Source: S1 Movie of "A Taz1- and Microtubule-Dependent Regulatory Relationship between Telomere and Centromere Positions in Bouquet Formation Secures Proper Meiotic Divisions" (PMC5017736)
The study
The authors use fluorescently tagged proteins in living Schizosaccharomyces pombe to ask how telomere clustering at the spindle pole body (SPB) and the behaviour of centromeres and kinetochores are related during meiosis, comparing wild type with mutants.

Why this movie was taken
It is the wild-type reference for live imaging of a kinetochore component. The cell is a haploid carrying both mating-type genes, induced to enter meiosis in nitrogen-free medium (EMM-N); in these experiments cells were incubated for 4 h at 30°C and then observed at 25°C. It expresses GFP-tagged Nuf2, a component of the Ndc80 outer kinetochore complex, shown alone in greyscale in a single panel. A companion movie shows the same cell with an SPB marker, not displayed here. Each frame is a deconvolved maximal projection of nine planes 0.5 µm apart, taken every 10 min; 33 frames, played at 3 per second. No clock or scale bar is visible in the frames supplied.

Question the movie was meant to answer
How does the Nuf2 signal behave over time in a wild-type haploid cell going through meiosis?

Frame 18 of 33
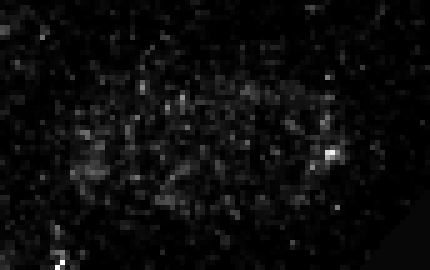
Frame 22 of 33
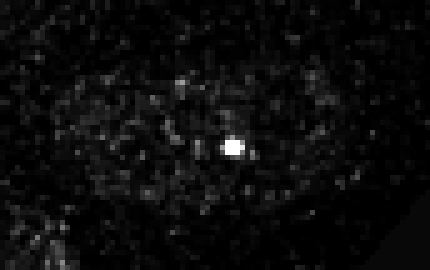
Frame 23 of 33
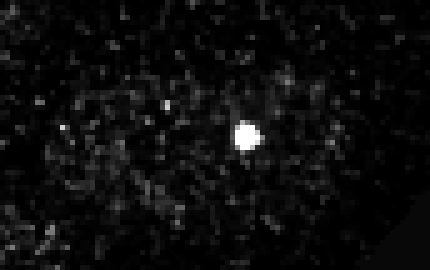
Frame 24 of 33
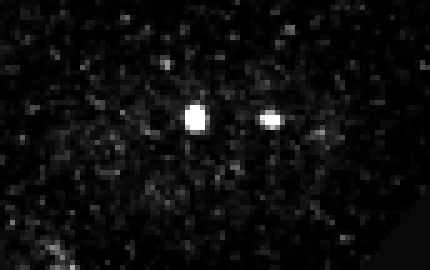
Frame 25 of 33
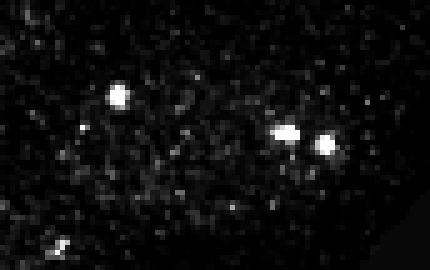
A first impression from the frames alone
Outer kinetochores re-form as one focus away from the SPB. Seen: after no stable focus from frame 3 to 20, Nuf2 returns as one compact focus and stays single and growing for three time points. From the companion recording described in the notes, it lies about a fifth and then nearly a third of the cell length from the single SPB. Known: telomeres, not centromeres, are at the SPB in meiotic prophase, so three released centromeres could be scattered. Inference: either the centromeres stay clustered by an SPB-independent mechanism or are regathered before reassembly, or one centromere loads first and strongly. The background does not explain a single distant focus.

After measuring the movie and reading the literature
Chromosome attachment sites reappear as one distant dot
In one filmed yeast cell about to divide by meiosis, the protein that links chromosomes to the division machinery came back as a single dot away from the pole, which by the last frame before the pole splits probably held the attachment sites of at least two of its three chromosomes.

The decisive tests, an inner-centromere marker and faster imaging of more wild-type cells, cannot be run here. What follows is one cell.

During meiotic prophase in fission yeast the chromosomes hang by their telomeres from the spindle pole body (SPB), and the centromeres, stripped of outer kinetochore proteins such as Nuf2, lie elsewhere. The first reader noticed that Nuf2 returns as one dot away from the SPB.

That is correct in 3 of 3 frames. In frames 21-23 one focus has more than twice the local contrast of anything else in the cell. The two-colour movie puts it 58, 88 and 43 pixels from the still-single SPB, about 1.2, 1.9 and 0.9 um. In frames 1-2 the same measurement gives only 5-11 pixels. Injected spots show that a second focus of 40k flux would always have been found, a dimmer one not.

What does the dot contain? Frame 25 has three nearly equal foci, as expected for three unpaired chromosomes. The frame 23 dot carries 1.7-2.5 times the light of one such unit and is hardly wider, so it probably holds at least two centromeres; whether all three is unclear, since it carries only 59-75% of the frame 25 total. In frames 21 and 22 it carries one unit or less. As Nuf2 is still accumulating, that could be one early centromere or several partly loaded ones. Saturation makes all fluxes rough, and the heavier side switches between frames 24, 25 and 26.

The claim that the background cannot explain a distant focus is too strong. With telomeres at the SPB, centromeres fall to the opposite side of the nucleus, as the paper draws. Its stills of wild-type haploids show one or two Cnp1 dots off the SPB and a single Nuf2 dot at the far end of a horsetail nucleus. At meiosis I entry, microtubules draw kinetochores back to the SPB before it separates, which fits the approach seen here, though microtubules were not imaged. In the one bqt1-delta cell filmed, Nuf2 returns next to the SPB.

The paper shows this moment: Fig 5B appears to be this cell, with one arrowhead on an off-SPB dot at -20 and 0 min, and Fig 4D counts off-SPB Nuf2. The text does not comment on the dot being single. Zygote papers call prophase kinetochores scattered, and the source counts 3.4 Cnp1 signals per zygote, so a tight group in a haploid is mildly interesting. An SPB-independent link is not excluded, but nothing here tests it.

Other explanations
1. One centromere loads Nuf2 first in frames 21-22 and others join by frame 23. For: flux in frames 21-22 (67-117k) is at or below one frame 25 unit (113-142k), and Nuf2-free centromeres are invisible. Against: total Nuf2 is still rising (about 67k, 107k, 288k, 328k, 382k in frames 21-25), so three partly loaded centromeres look the same. About 40% for frames 21-22; it overlaps with the best explanation, so the figures do not add to 100%. 2. An active SPB-independent cluster lasting through prophase. For: one compact spot in 3 of 3 frames; low chance coincidence. Against: Fig 4C haploids often show two separate Cnp1 dots; zygotes average 3.4 Cnp1 signals; other work calls prophase kinetochores scattered. About 10%. 3. Foci overlapping along the projection axis: possible in one frame, about 5-10%. 4. Nuf2 aggregate off the centromeres, or a hot pixel. Against: it persists, brightens and gives way to three units between two SPBs. The paper does report centromere-free Nuf2, but in taz1-delta (Fig 3E). Less than 3%. 5. Display scaling or bleaching. Against: background median 12-13 in frames 21-25. Less than 2%.

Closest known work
Nearest: PMC5017736 (source, opened): same cell and same off-SPB dot in Fig 5B. What is left as new is only the reading that the single dot holds several centromeres, and that rests on one frame of one cell. PMC8060462 (review, opened): at meiosis I entry kinetochores lie scattered far from the SPB and are retrieved by radial microtubules before SPBs separate. Same: off-SPB position and approach before separation. Differs: scattered, paired homologues; it cites Kakui 2013, which I did not open. PMC9701203 (Dis1, opened): scattered kinetochores collected at meiosis I onset in zygotes with Mis6 marking; differs in ploidy. PMC1899494 (review, opened): the NMS (Nuf2-containing) complex reappears at centromeres in late prophase; no count of foci in the passages read. PMC5674143 (opened): only cites kinetochore reconstruction. Hayashi 2006 (PMC1679682) could not be opened. PMC2859069 and PMC5074576 (abstracts only): non-homologous centromere coupling in budding yeast, including haploid meiosis; depends on Zip1.

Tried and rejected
Artefacts (noise peak, display scaling, saturation): rejected as the cause of the focus by persistence, stable background and clipped-Gaussian fits. A bright hidden second focus: excluded by spot injection, but not a dim one. Random overlap of three scattered centromeres: unlikely by simulation, which ignores telomere tethering and retrieval. Counting centromeres by flux: not decisive in frames 21-22, where it gives one unit or less, and only 'at least two' in frame 23. bqt1-delta movie as a repeat: not valid, as its Nuf2 is at the SPB.

